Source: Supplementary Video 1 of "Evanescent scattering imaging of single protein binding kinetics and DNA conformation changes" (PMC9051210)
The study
The authors test a label-free microscope in which totally internally reflected light makes an evanescent field at a plain cover glass. An objective above collects light scattered by material at the surface and by the glass's own roughness. There are no cells and no fluorescent dyes.

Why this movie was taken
It compares four purified proteins of different sizes, each flowed (5 nM in the paper's experiment) over glass chemically activated (NHS) to increase non-specific binding. Four labelled panels: bovine serum albumin (BSA, top left), mouse IgG (top right), human IgA (bottom left), human IgM (bottom right). All share the same grayscale. Images are differential: the previous frame is subtracted from each frame to remove static background, so brightness reports a gain in scattered light since the previous frame. Illumination 450 nm. Scale bar 2 µm. No clock is printed; the frame interval and any frame averaging in the movie are not stated.

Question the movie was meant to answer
What signals appear over time with each protein, and how do the four panels compare?

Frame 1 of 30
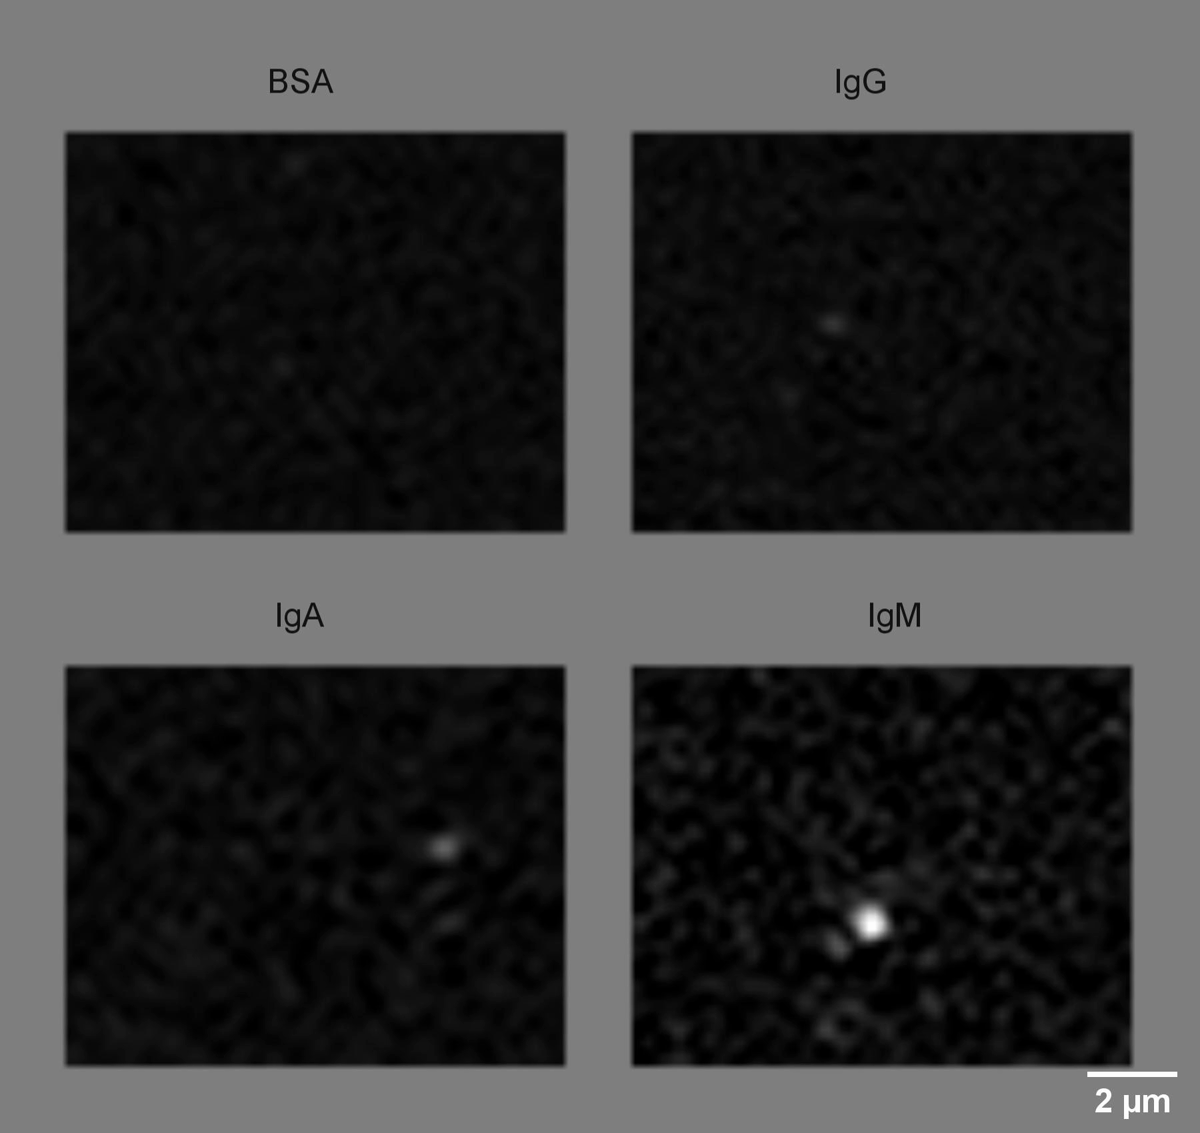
Four purified proteins, each in solution over activated glass, are being caught as they land. Diffusion brings molecules to the surface, where contact can hold them and NHS esters can bond covalently with exposed amines, mainly lysines. The evanescent field reaches only on the order of a hundred nanometres into the liquid, so a protein scatters appreciably only near the glass. Mass is the variable: from other work, BSA is about 66 kDa, IgG about 150 kDa, IgA about 160 kDa as a monomer and 340 kDa as a dimer (PMC13167803), and pentameric IgM near 950 kDa. Larger proteins are more polarisable. If their light interferes with light from the glass roughness, signal should rise roughly in step with mass, as in related interferometric imaging (PMC10436351), rather than with its square.

In this first difference image, IgM shows one intense spot, IgA a weaker one and IgG a fainter one, while BSA has nothing clearly above background. These are probably molecules that have just arrived, and their brightness order follows the expected mass order. One event per panel cannot exclude aggregates, or separate lasting attachment from a brief visit. Each spot is diffraction-blurred, far wider than a protein, so brightness rather than width carries the size information. The faint lobe beside the IgM spot could be a second arrival or an interference side lobe. IgM's grainier background means weak events there need caution.

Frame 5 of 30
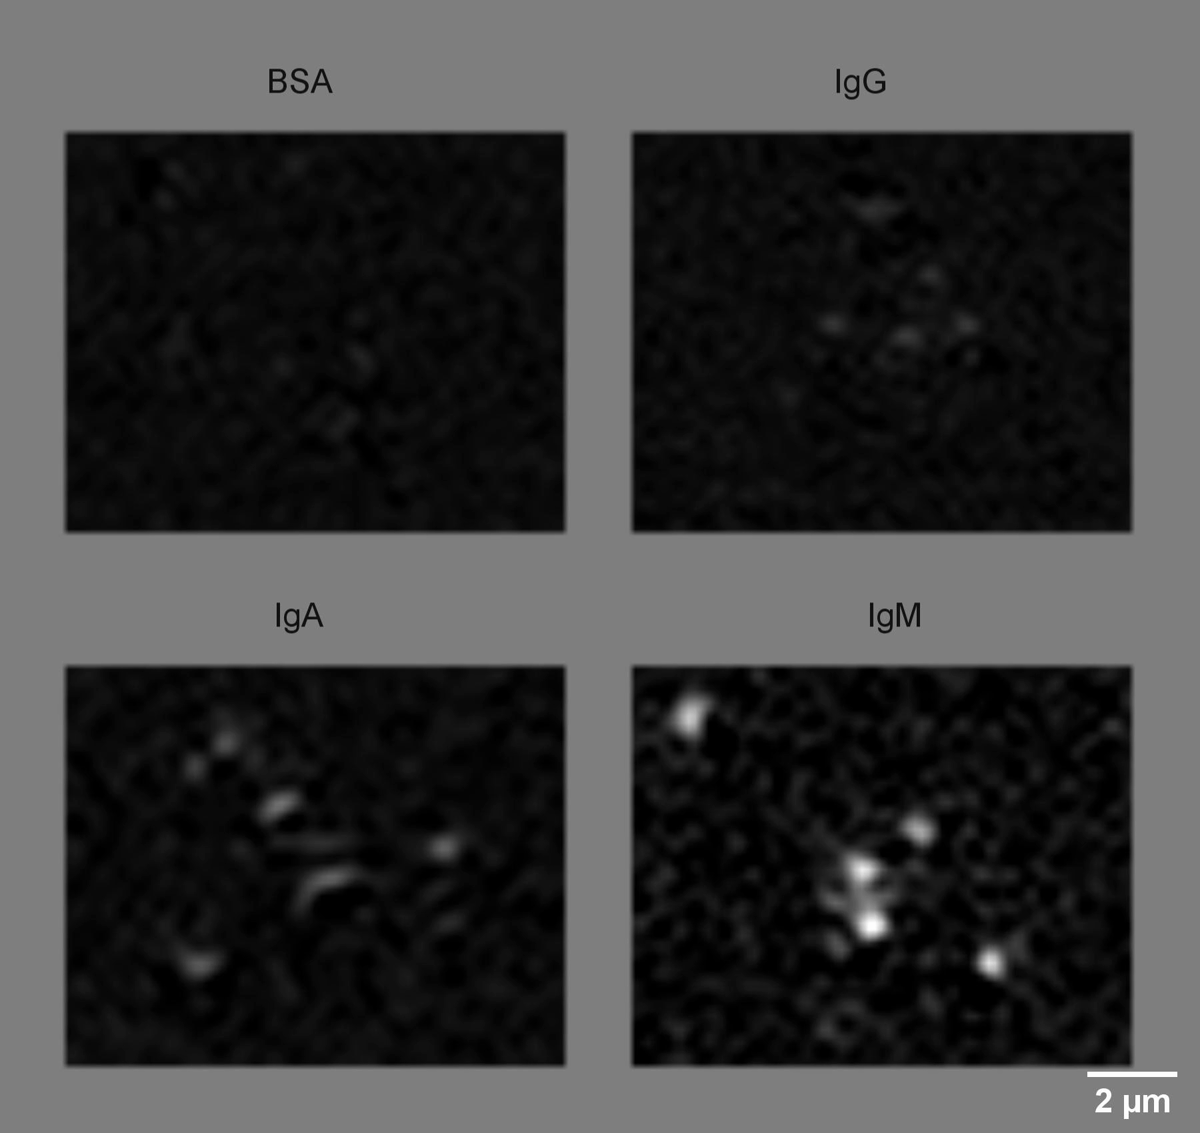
Individual proteins are probably sticking to the activated glass at separate sites, each by its own chance encounter. IgM gains four strong spots, IgA four weaker, IgG four fainter and BSA four fainter still. Each BSA gain is only about half an IgG gain and looks like background in a still image, but it arrives in one step while the rest of the panel does not change. The mass ordering therefore now rests on several events per protein, although brightness varies within each panel, perhaps from orientation, aggregates or the local glass.

Earlier spots stay put at constant brightness. A simple frame-to-frame difference would show a bound molecule once and then cancel it, so this display accumulates arrivals; persistence here does not prove lasting attachment. Each step adds one patch per panel, changing signal only within about 1.2 µm of the arrival, whichever protein it is, and the grain elsewhere is frozen. The movie was therefore apparently built from selected events, so its even pace cannot compare binding rates, and empty glass cannot show how noisy it was.

IgA's arc-shaped signals are far larger than any antibody; they probably arise from interference between the protein's scattered light and light from nearby glass roughness, not from elongated molecules.

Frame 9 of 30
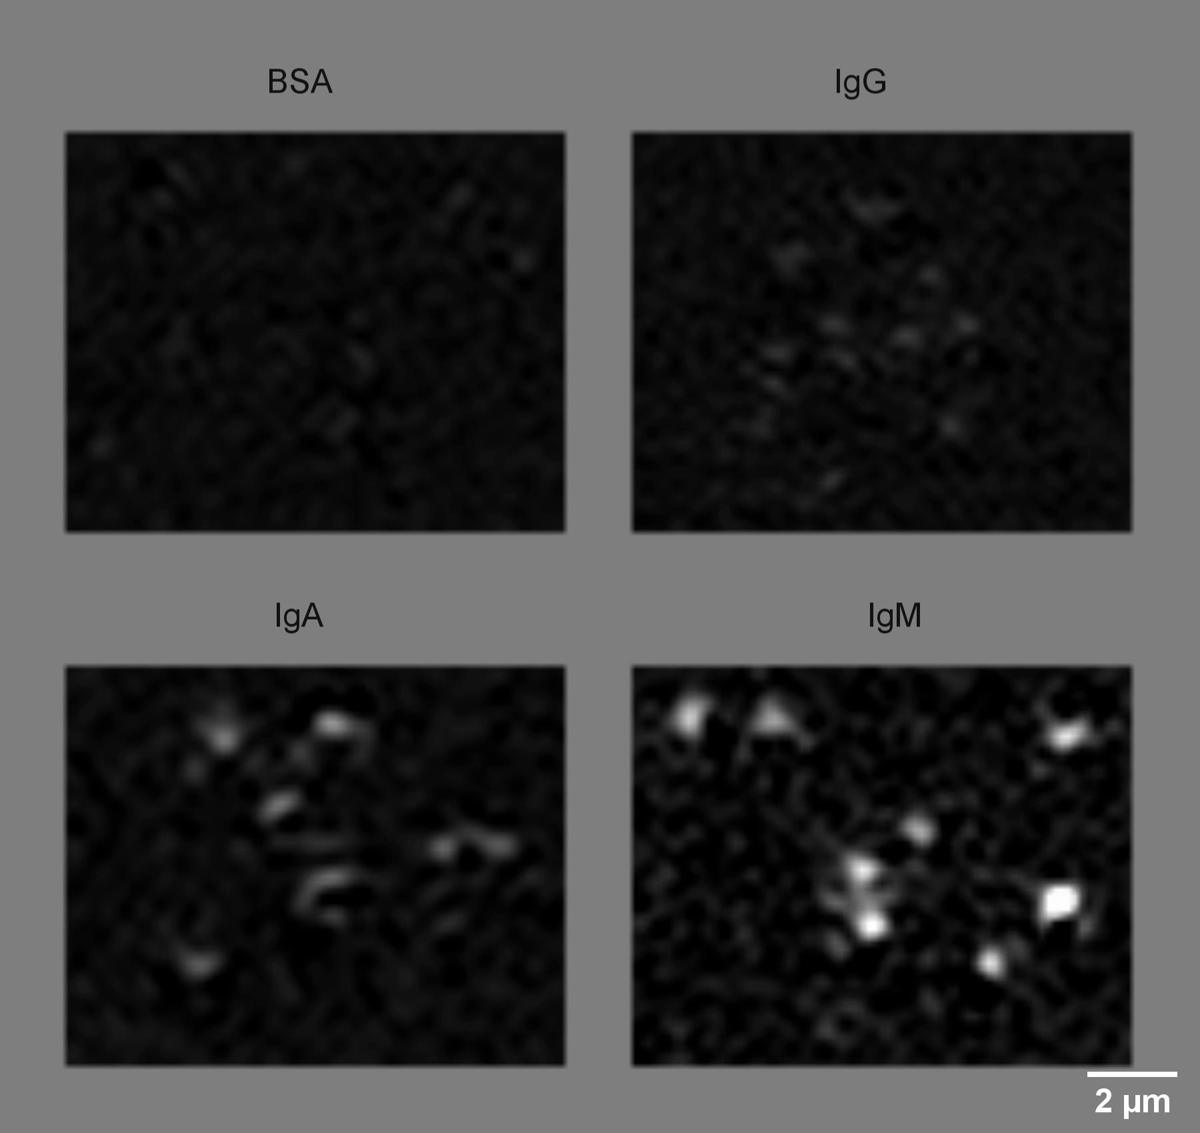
Proteins probably keep landing at new sites, and two now seem to share one. In the IgM panel, a strong spot appears near one edge, then a second above it; the first then broadens and brightens in a single step, and a weaker triangular signal follows elsewhere. The step suggests another IgM bound within the optical blur of the first, so that spot's final brightness would no longer report one molecule; its centre is already at the display limit, so the gain shows mainly around the rim. IgA likewise gains signal over an existing spot and beside its arc, as well as at fresh sites. New signal adds to old, as an accumulating display should.

IgG gains about seven faint spots, two at a time in three of the four steps, so a step need not hold only one arrival. BSA gains five patches, two of them in one step. All are close to the size of its earlier gains, about half an IgG gain, which makes them probable single BSA landings, although noise that was scored as an arrival would look the same. The mass ordering holds overall, but IgM's weakest signal approaches IgA's strongest, so brightness alone would not identify every molecule.

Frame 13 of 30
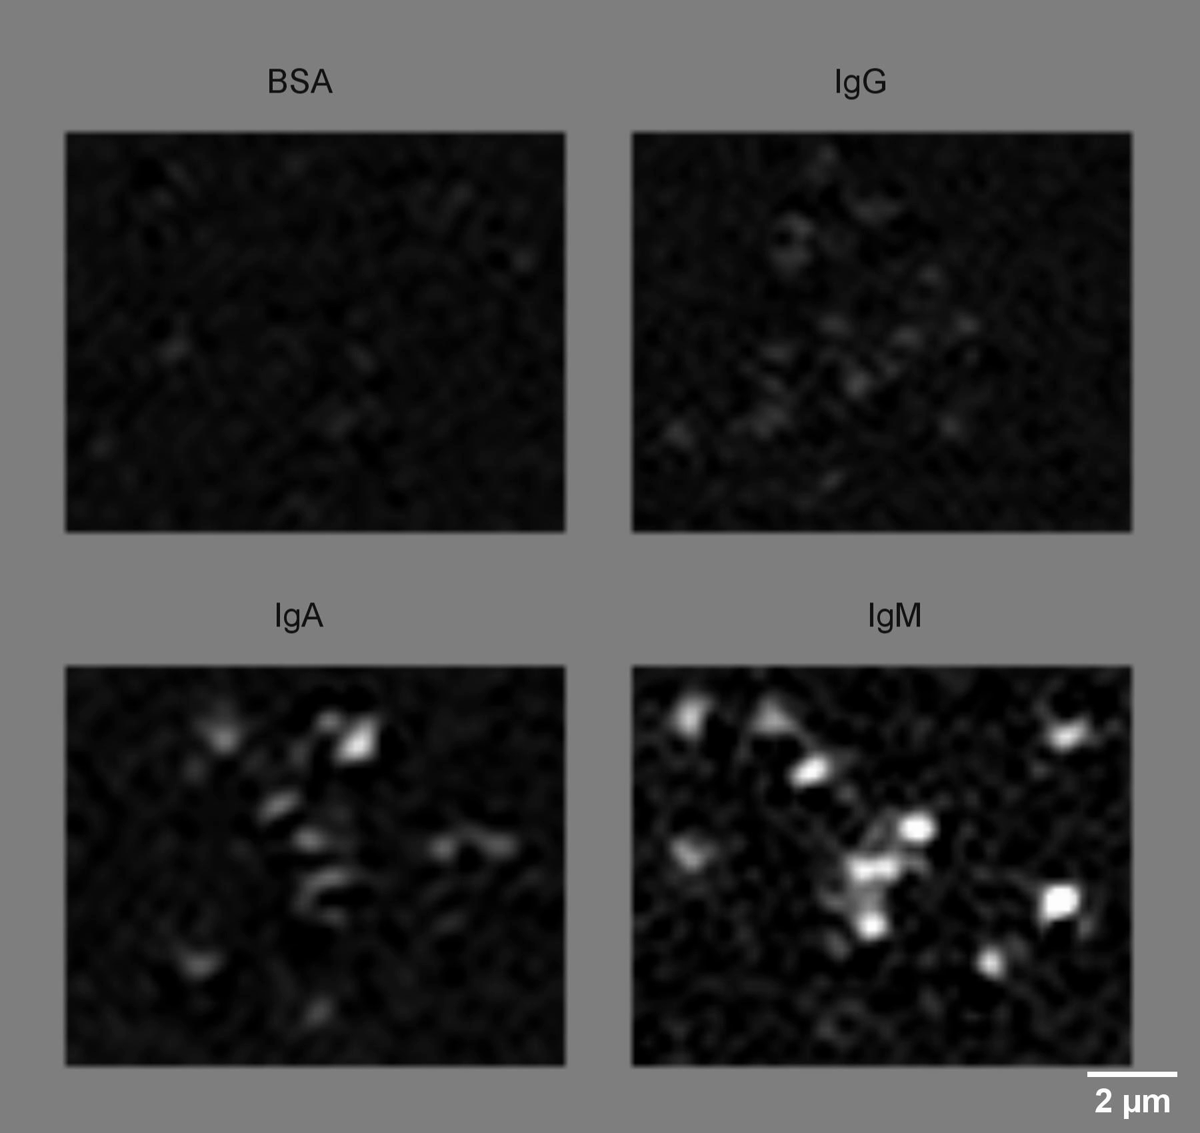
More molecules of each protein probably bind, and crowding now makes new landings alter older signals. One IgM appears at a fresh site; an existing central spot then brightens in one step, its neighbour gains a second lobe, and a weaker spot follows elsewhere. The neighbouring gains probably mark molecules binding within the optical blur of earlier ones. Near-saturated display makes those steps hard to size.

IgA shows that adding protein can also subtract signal: as a new spot appears beside an older one, about 0.6 µm away, the older one dims, and it dims again when the new spot later brightens. Because scattered light interferes with light from the glass, an arrival can carry dark lobes that cancel nearby signal. Both losses come in the same step as a gain beside them, which fits such lobes better than detachment. Two further IgA signals arrive at other sites in between.

IgG adds several faint spots and a ring-like pattern, probably overlapping interference lobes. BSA gains one patch per step; the first falls within about 0.15 µm of an earlier BSA patch and adds a gain of ordinary BSA size, so a second molecule, or the same reinforcing spot of glass, is being reported there. The overall mass ordering holds.

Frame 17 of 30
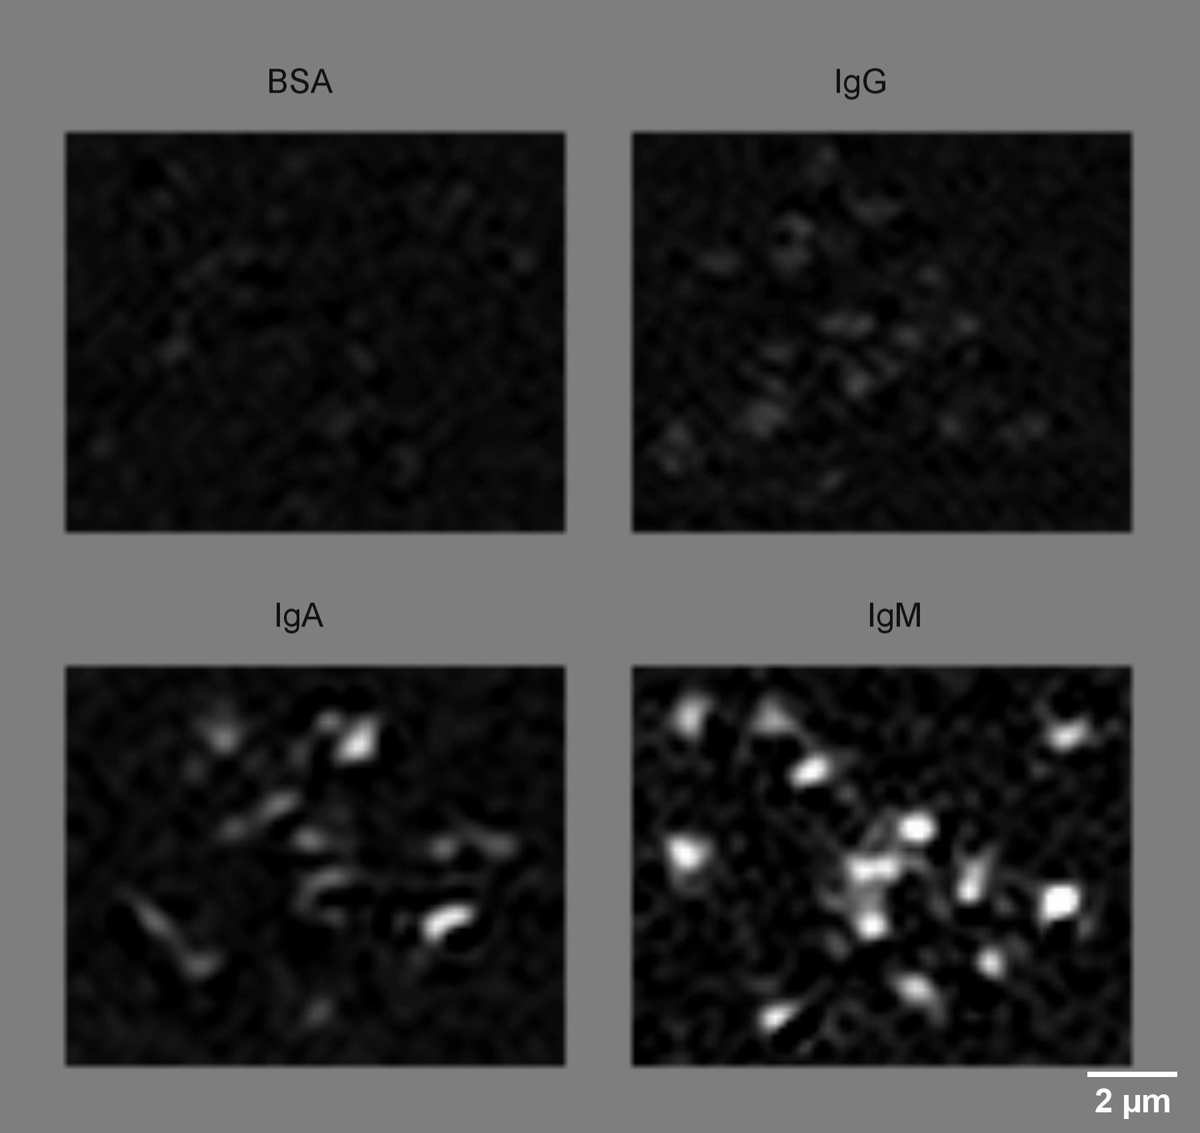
Proteins probably continue to land independently, and most of the glass is still free: three new IgM spots appear one at a time, while a weak older spot brightens in one step. That gain is at least as large as the weaker separate IgM arrivals, though it reaches the display limit, so a second molecule probably bound within its optical blur. The crowding I described earlier is optical, not chemical: an antibody tens of nanometres across occupies a tiny part of its blurred spot, so these few events leave nearly all of the surface uncovered.

One IgA event appears abruptly with dark flanks and is as bright as a typical IgM arrival, about 1.6 times the strongest earlier IgA gain. It could be an aggregate, a larger polymer or a molecule where glass scatter reinforces its signal; it weakens brightness as a measure of single-molecule mass. Another IgA event adds a streak beside an older spot, probably interference-shaped.

IgG gains several faint spots. BSA gains one patch in every step, some arc-shaped, each again about half an IgG gain, so its probable landings are as regular in this display as those of the antibodies, only weaker. The ordering holds on average.

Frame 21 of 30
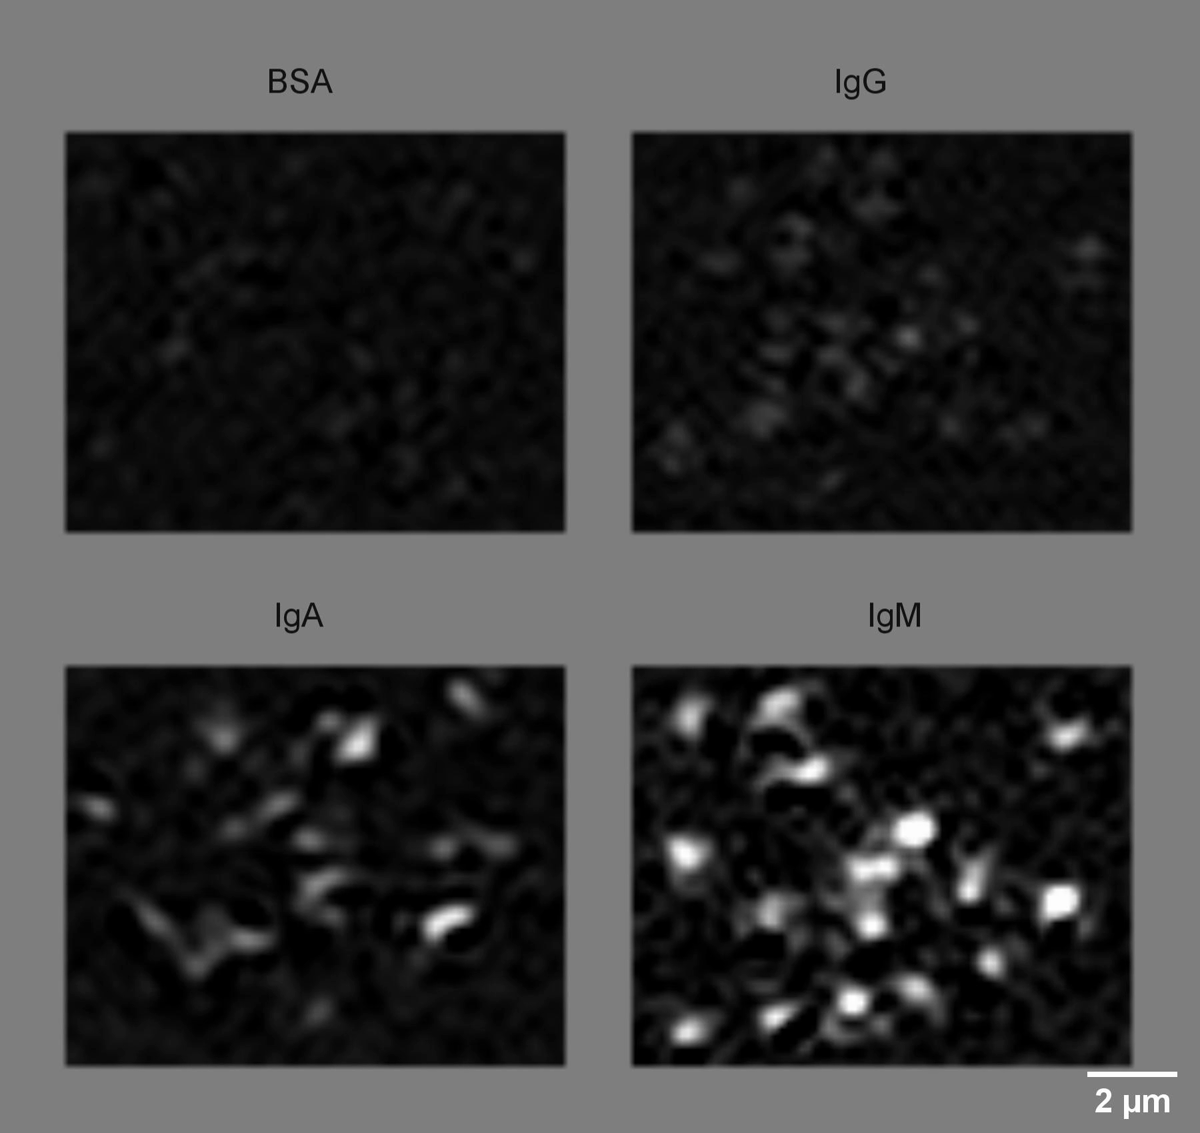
Proteins probably keep binding independently. IgM twice gains signal at two places in a single step: first a new spot near the lower edge while a bright central spot enlarges, and later a diffuse spot while an older spot grows a side lobe. The two places are about 6.5 and 3 µm apart, too far for one blurred molecule, so two arrivals are likely each time. Between these steps, the weak triangular IgM signal brightens into an arc as glass just beneath it darkens, an interference-like pairing, and another strong spot appears with a faint ring below it.

IgA strengthens its central arc, gains a branched signal beside an older streak, probably overlapping interference patterns, and then adds two fresh spots. IgG gains two signals close together in one step and the patch between them dims, so overlapping lobes explain the loss more readily than release; faint spots follow, and one brighter one near an edge. BSA gains one patch per step at four sites. An older BSA arc weakens where the second of these lands beside it, so its fading does not argue against the earlier arrival. Average signal still follows expected mass.

